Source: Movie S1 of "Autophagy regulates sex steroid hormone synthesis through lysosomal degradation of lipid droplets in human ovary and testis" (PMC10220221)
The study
The authors use human ovarian and testicular tissue, primary luteinized granulosa cells collected from IVF patients at oocyte retrieval, and a granulosa cell line. They ask what part autophagy plays in making sex steroid hormones, and compare cells from patients with normal and defective luteal function.

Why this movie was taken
It is the normal luteal function case, to be compared with cells from patients with defective luteal function. No drug or hormone treatment in culture is given in its caption. Living cells are stained with BODIPY (green, lipid), LysoTracker (red, lysosomes) and Hoechst 33342 (blue, nuclei) and imaged on a confocal microscope at 37 °C and 5% CO2. Single panel; 61 frames, about 1 min apart by the printed clock, for about 1 h. Scale bar 25 µm. A separate movie shows this condition at higher magnification.

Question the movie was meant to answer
How do the amount and location of the lipid signal change over an hour in these cells, and what is its spatial relation to the lysosomes?

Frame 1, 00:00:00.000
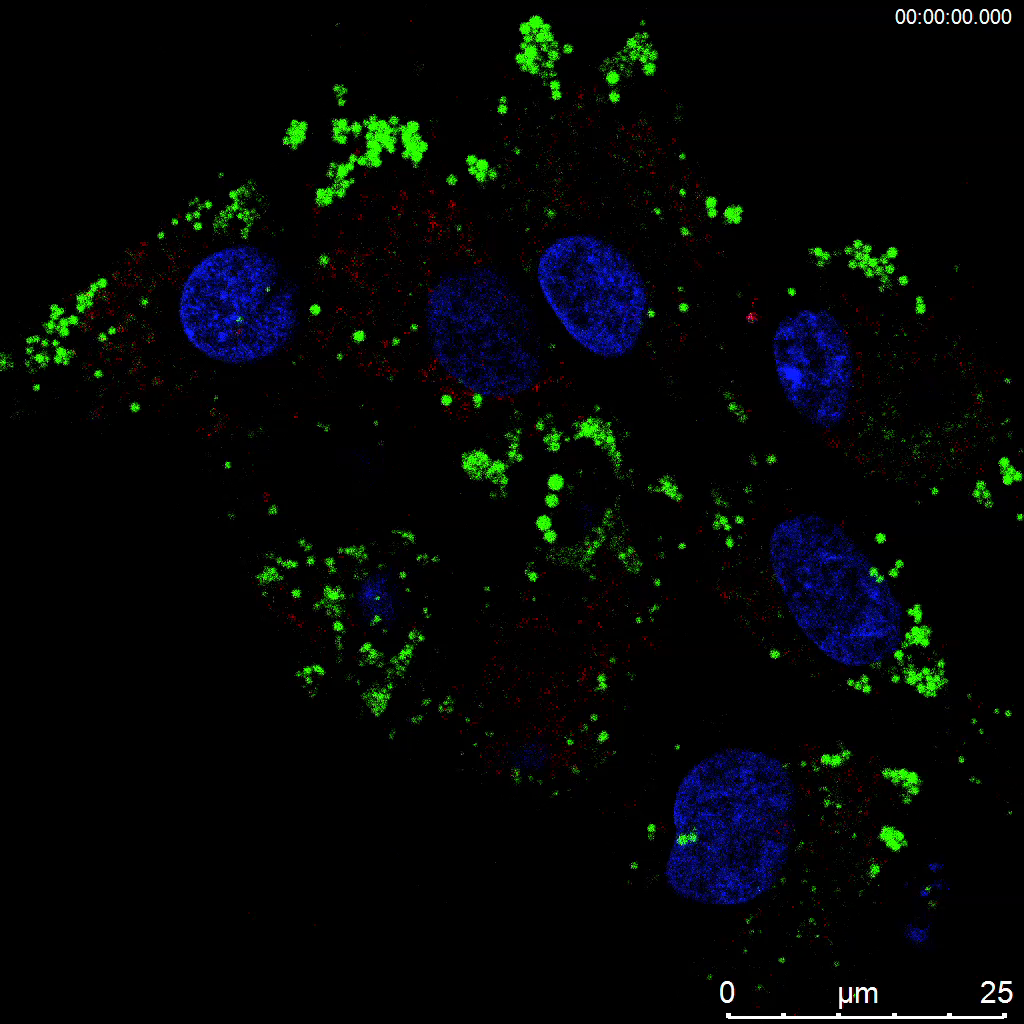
These are luteinized granulosa cells, which after ovulation turn cholesterol into progesterone. They take cholesterol from lipoproteins or make it, and store the surplus as cholesteryl esters in lipid droplets, which BODIPY marks along with other neutral lipid. To be used, the ester must be cleaved, either by neutral lipases at the droplet surface or, in lipophagy, by acid lipase after an autophagosome delivers droplet material to a lysosome. In steroidogenic cells generally, StAR then moves the free cholesterol into mitochondria, where CYP11A1 begins steroid synthesis. The movie asks whether the stores change over an hour and whether they meet LysoTracker-stained acidic compartments.

At the start, the cells are well stocked with lipid: droplets, many about 1 µm across, pack into grape-like clusters, mostly toward the cell margins, with single droplets scattered nearer the nuclei. Acidic compartments appear as fine, weak puncta through the cytoplasm around the nuclei. The two pools are largely separate, with little clear overlap, though one thin optical section and faint LysoTracker could hide small contacts. The main nuclei are smooth and uncondensed, as expected of viable cells. One frame shows stock and arrangement; it cannot tell whether lipid is being stored or consumed.

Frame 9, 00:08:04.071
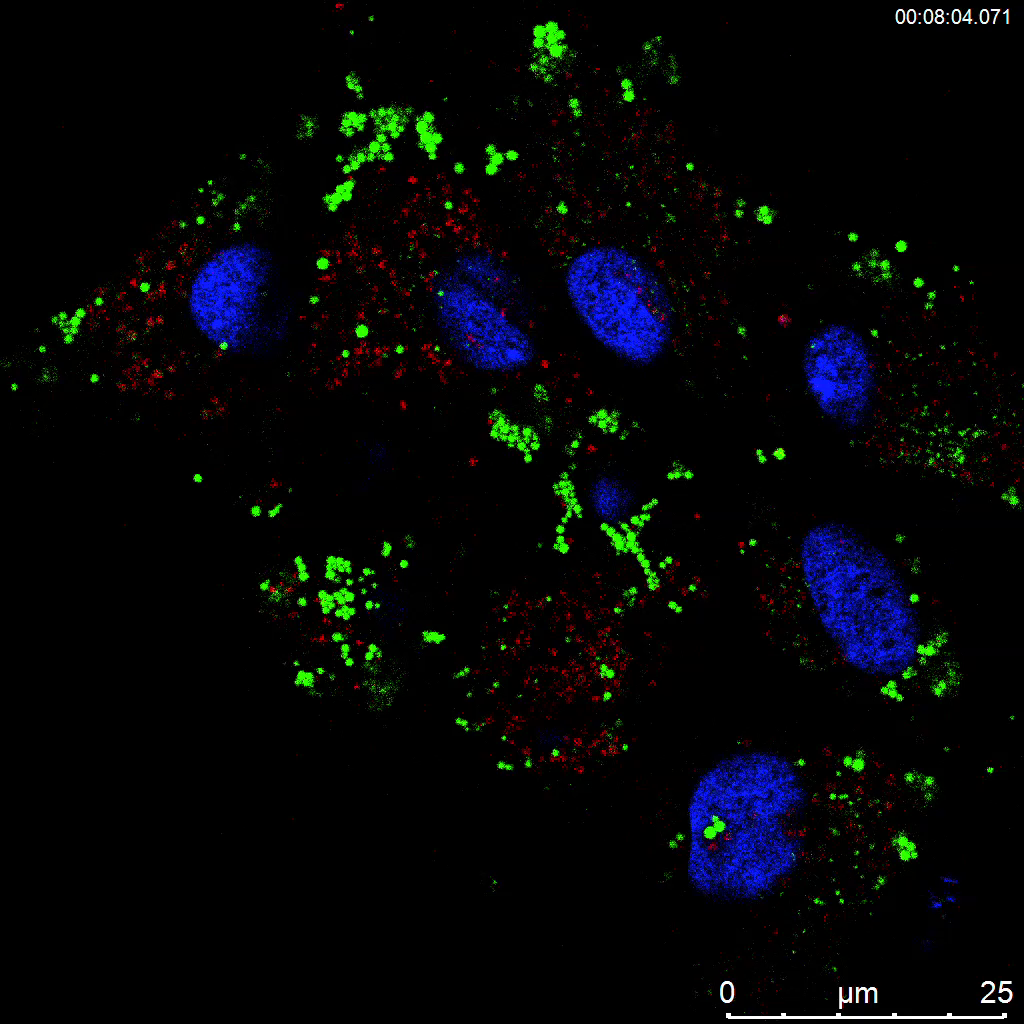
The cells' acidic compartments become much easier to see, while their lipid stays mostly in separate droplets. LysoTracker signal about doubles over the first five minutes, with its largest jump between one and two minutes. Hoechst climbs over the same period, rising about 1.6-fold by eight minutes in the narrow upper nucleus, whose outline hardly changes. Dyes are therefore probably still loading into the cells; faster lysosomal acidification is possible but untested.

Droplet signal also rises at first, by about a fifth. Then, between six and seven minutes, BODIPY and LysoTracker each fall by about a quarter in a single step, while the nuclear profiles shrink together. Cells could not use that much lipid in a minute and shrink their nuclei too, so the thinned marginal clusters mean that the section jumped to another depth. In the central cell a small nuclear profile appears as large droplets give way to chains of smaller ones around it, again as expected when the section passes through a different level of the cell.

The brighter lysosomes stay in the cytoplasm around the nuclei, and most puncta lie between or beside droplets. A few close neighbours, as in the lower-left cell, would allow lipophagy but do not show it.

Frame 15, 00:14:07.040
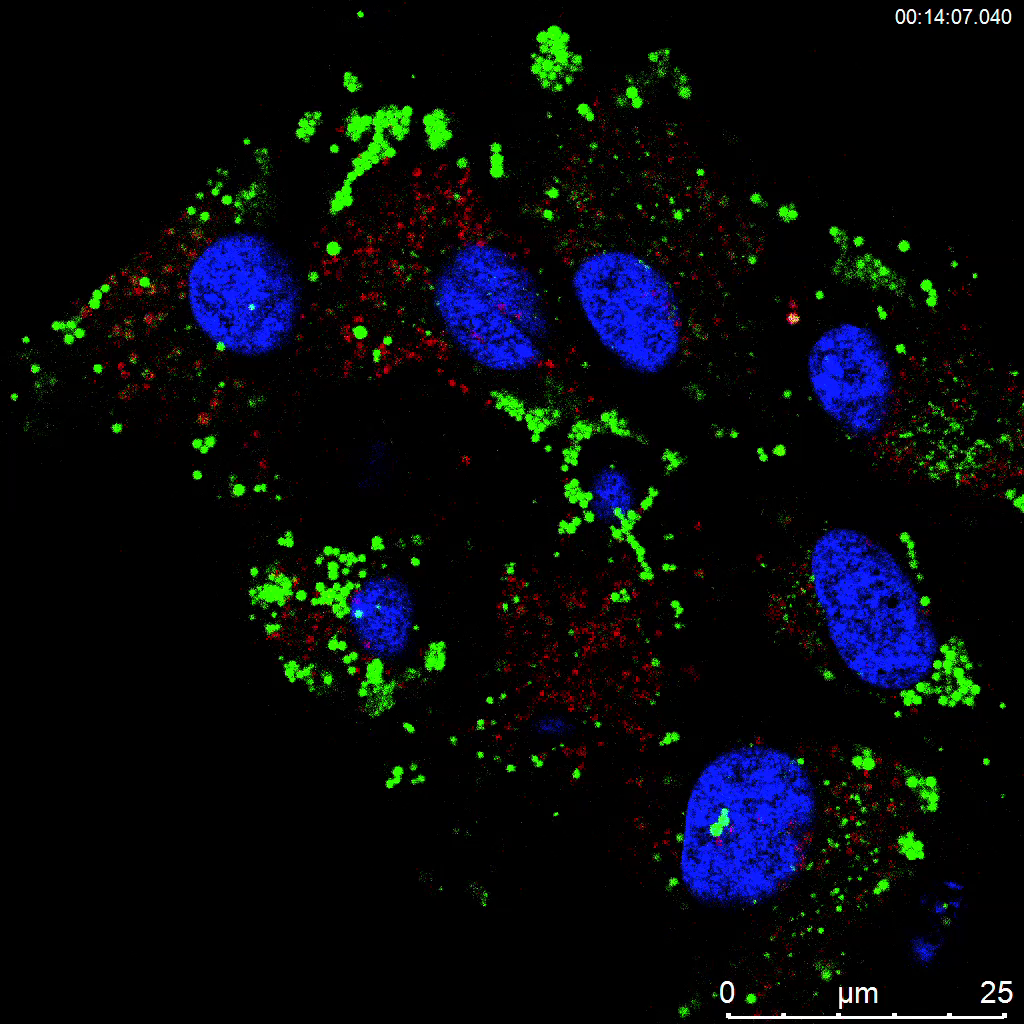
The cells show about 1.7 times more BODIPY signal in this section than six minutes ago, but probably have not made that lipid in the time. By ten to eleven minutes the signal has regained what the abrupt depth jump removed, then it goes on rising. In the lower-left cell, droplets fill in as its nucleus, barely visible before, grows steadily into view, and the upper-left nucleus fills out too. Nuclei do not form or expand like this in minutes, so the section is reaching a different depth. Hoechst also brightens by more than a third in the narrow upper nucleus, whose outline grows only slightly, so continued dye uptake probably adds to the gain.

In the central cell, separate clusters link into a chain curving around the small nuclear profile by about 11 minutes and are partly separate again at 14, while that profile fades and returns. The chain is therefore more likely a contour passing through the section than a lasting regrouping. Droplets stay individually resolvable, with no clear fusion or shrinkage.

LysoTracker puncta remain perinuclear and mostly separate from large droplets. Several in the upper-left cell now carry weak BODIPY signal, more than at eight minutes, which could be lipid inside acidic compartments or simple overlap. One body beside the upper-right nucleus gains BODIPY signal on top of LysoTracker, but Hoechst-channel signal is present too, so autofluorescent material or debris is possible.

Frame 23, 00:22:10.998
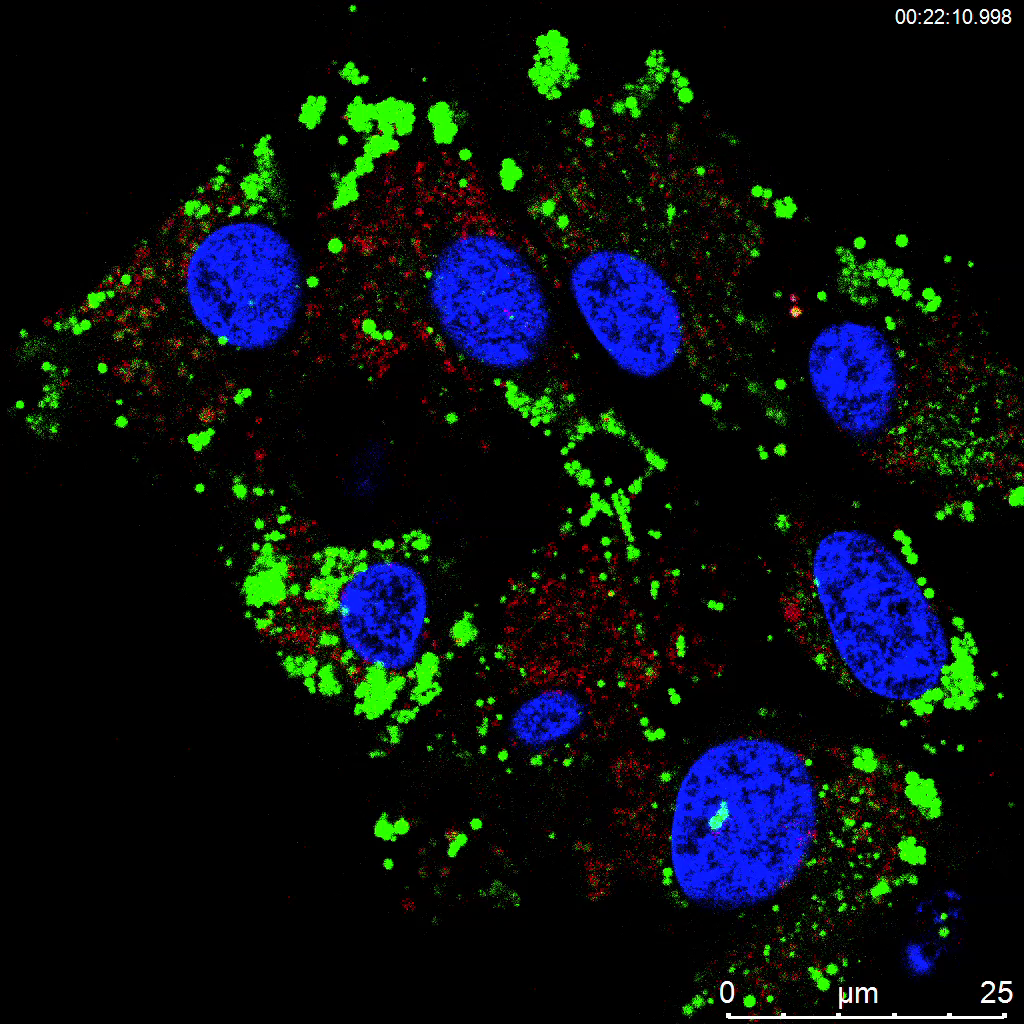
The cells still hold their lipid in stable, peripheral stores, and a further 1.6-fold gain in BODIPY signal fits changing depth plus dye uptake better than synthesis. The central cell's nuclear profile shrinks and is gone by about 21 minutes, while the nucleus in the cell below it widens steadily and the lower-left nucleus expands mainly before 18 minutes. One section can leave a higher-lying nucleus as it enters others, whereas nuclei cannot vanish or form this way. LysoTracker and Hoechst signals rise over the same minutes, so the gain is not specific to lipid. In the lower-left cell droplets fill into dense clumps; fusion is not resolved in that crowded, saturated signal. Several isolated droplets that stay in view look 10 to 20% wider, which brighter dye in a saturated image could produce without added lipid.

The central droplets persist as a ring around the emptied space, as expected of a droplet-lined contour.

LysoTracker puncta stay around nuclei, largely apart from the big droplets. The upper-left cell keeps its mixed puncta, compatible with lipid in acidic compartments but not proof of lipophagy. The body beside the upper-right nucleus now looks mainly LysoTracker plus BODIPY, weakening the case for debris without excluding autofluorescence.

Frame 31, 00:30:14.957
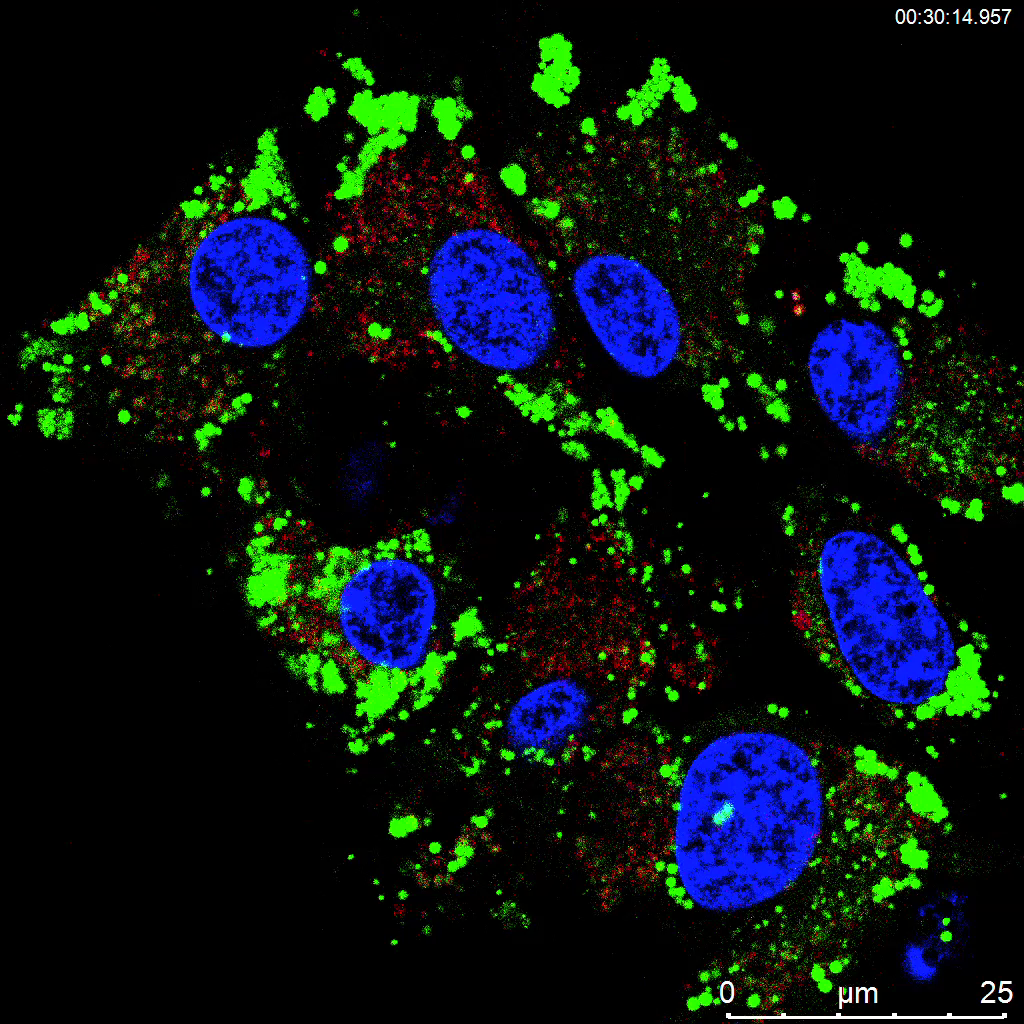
The cells keep their lipid in peripheral clusters, with no sign of net consumption at half an hour. BODIPY signal rises by another third while Hoechst gains only about a tenth, so nuclear staining is nearly complete but the lipid signal is not. The ring of droplets left around the central cell's vanished nucleus loses its outline, leaving an oblique band and a compact cluster below it. Droplets probably cover that nucleus like a shell, so this fits a section passing beyond its pole, although some droplets may also have regrouped.

Several other nuclei widen slightly, including the small one below, and a second faint Hoechst patch emerges late in the dark central region. Changing depth therefore still contributes to the fuller marginal clusters. Continued BODIPY uptake probably adds to this, especially to the finer cytoplasmic signal; new esterification is not excluded, and saturation hides modest changes in droplet content.

Lysosomes stay perinuclear and mostly apart from the large droplets. In the upper-left cell, the rounded puncta, about 0.5 to 1 µm across, gain BODIPY signal and overlap with LysoTracker more closely than at 22 minutes. That makes chance one-frame overlap unlikely and suggests that acidic compartments there contain lipid or take up the dye. No droplet is seen entering one, so lipophagy remains possible at a small scale, not demonstrated.

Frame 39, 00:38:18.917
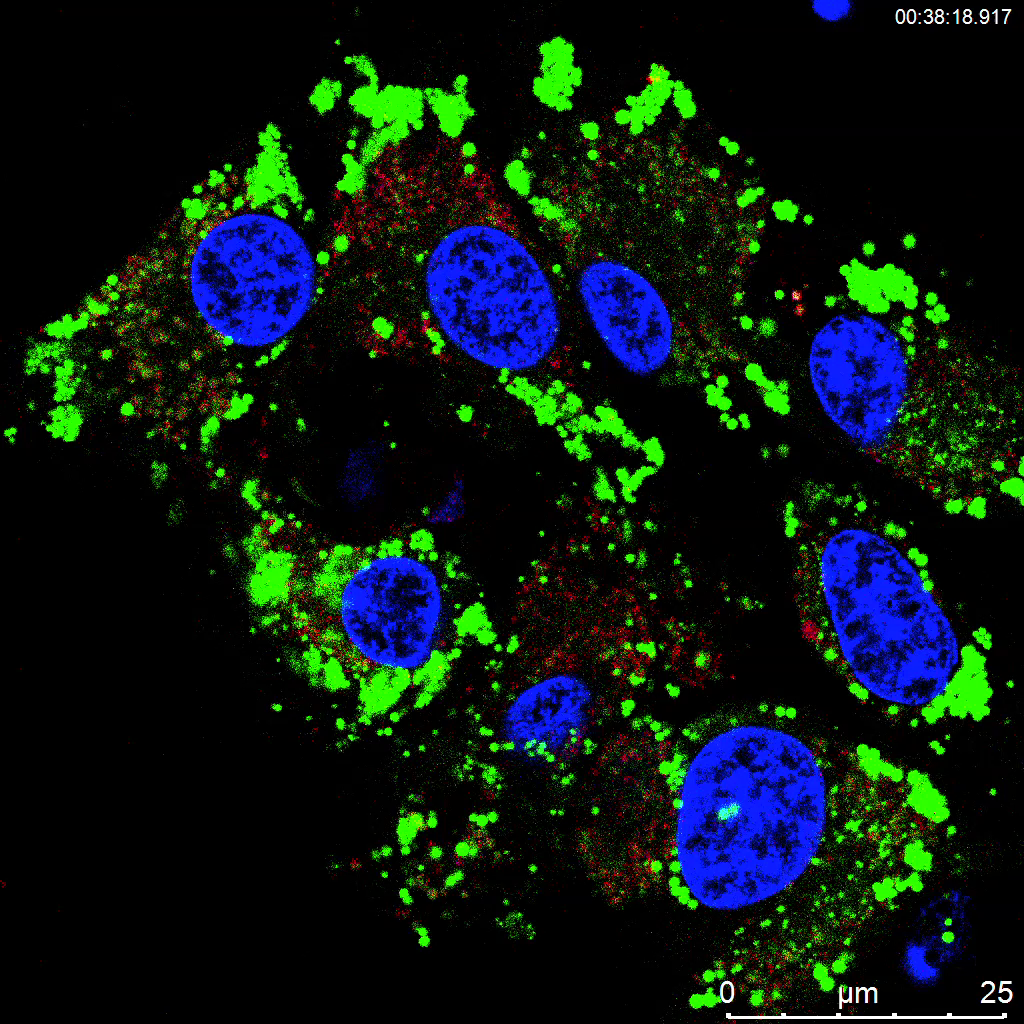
The cells now change more slowly: their lipid remains in marginal clusters, BODIPY rises by under a fifth and LysoTracker hardly at all, and some droplets seem to be regrouping rather than being used up. In the central cell, the oblique band and the cluster below it join into a hook over about four minutes, then hold. Neighbouring nuclei change in mixed directions (one upper nucleus loses about a fifth of its profile while others widen slightly), so a uniform depth shift explains this less well than earlier changes. Droplets may be carried by motors along microtubules, as in other cells, but newly sectioned droplets could also bridge the gap. Individual droplets still show at the edges, so clustering does not mean fusion.

The BODIPY gain now includes the upper-left cell's fine puncta, where overlap with LysoTracker strengthens again. In the same cell, a droplet about 1.1 µm across gathers LysoTracker signal at its edge and over it from about 34 minutes while keeping its size. Beside the LysoTracker-rich cell below the hook, another BODIPY-positive body lies within a small group of acidic puncta for several minutes. Both are closer and more lasting than most pairings, and could be contact, lipid uptake or overlap in depth; no engulfment or shrinkage is seen. Most large droplets remain apart from lysosomes.

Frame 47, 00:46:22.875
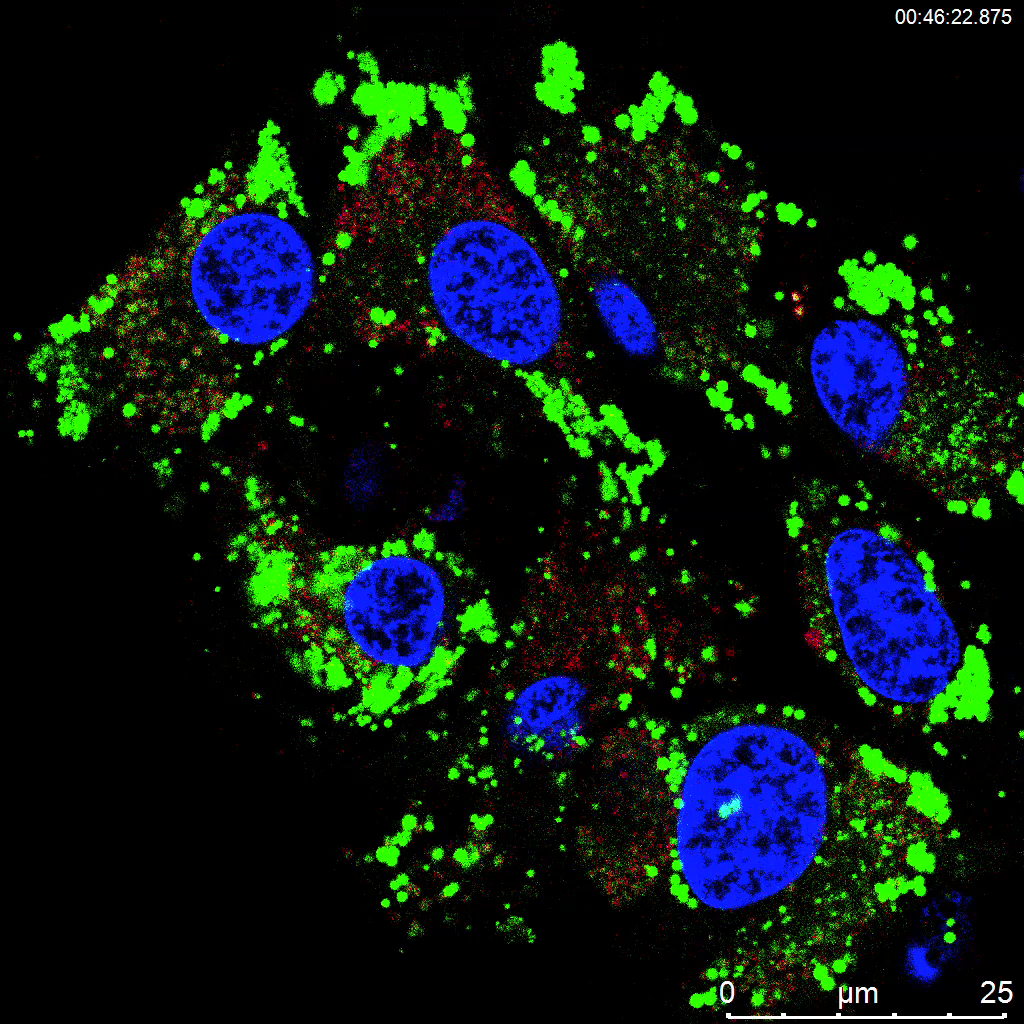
The cells keep their lipid stores largely intact. BODIPY signal levels off after its long rise, and the marginal clusters and the central hook remain, with no general loss that would indicate net consumption. Among the nuclei, the upper cell's narrow one contracts steadily to about half its profile, becoming a small, smoother-textured oval, while its neighbours barely change. It is probably being cut ever nearer its pole, by slight depth drift or its own movement. Chromatin condensation is unlikely, since it does not brighten or fragment.

At the lower margin of the group, a pair of droplets opens into several separate ones, so clustering looks at least partly reversible, though sectioning may contribute.

Large droplets still mostly avoid LysoTracker-stained compartments. The acidic puncta around the BODIPY-positive body below the hook no longer stand out, which weakens that association as a case of engulfment. In the upper-left cell the fine mixed puncta persist, and the droplet with LysoTracker signal over it shows the most overlap at about 44 minutes, then less, without shrinking.

A small Hoechst-positive body travels about 20 µm past the cells in roughly seven minutes, pausing midway, and is gone. It could be a leukocyte carried over from follicular aspiration, or a drifting nuclear remnant.

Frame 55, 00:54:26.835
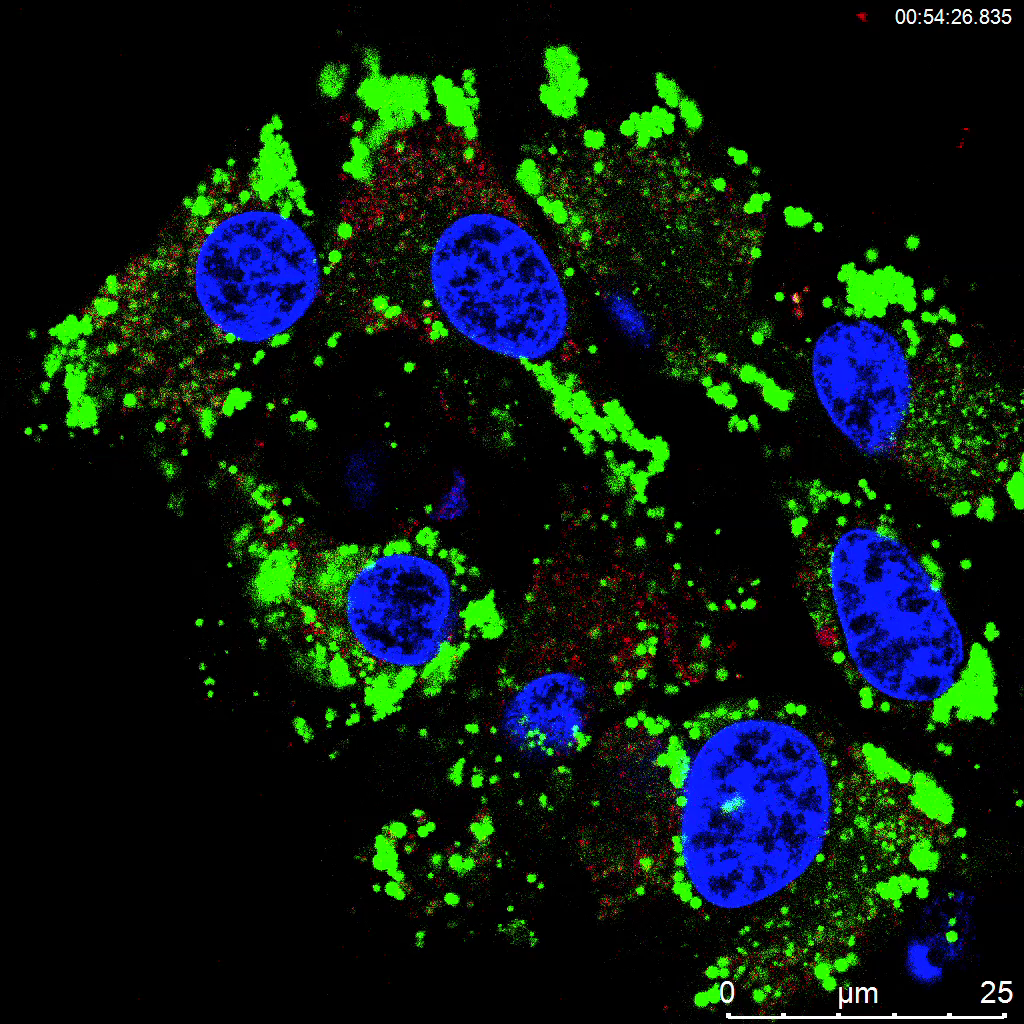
The cells still hold their lipid in marginal clusters, and nearly an hour without general loss argues against large-scale net consumption, though saturated BODIPY would hide small changes. BODIPY signal gains only a few per cent, so it is near its plateau. The central hook persists with only minor reshaping, so the regrouped droplets have stayed together for over ten minutes.

The upper cell's narrow nucleus keeps shrinking and fades to a faint sliver, dimming mostly after 50 minutes. Dimming rather than brightening supports a cut approaching its pole and argues further against chromatin condensation. Its neighbours keep their outlines, while a weak Hoechst patch emerges beside the largest nucleus, so a slight local or focal change in depth is likely.

In the cell below the hook, acidic compartments lie among small droplets but grow slightly dimmer, with no lasting coarsening that would suggest lysosomes enlarging or fusing. That proximity would permit lipophagy, but no droplet is seen entering one. An irregular Hoechst-positive body in the dark central region strengthens, and its weaker LysoTracker signal rises in proportion; it may be nuclear debris in an acidic compartment, or simple overlap coming into section.

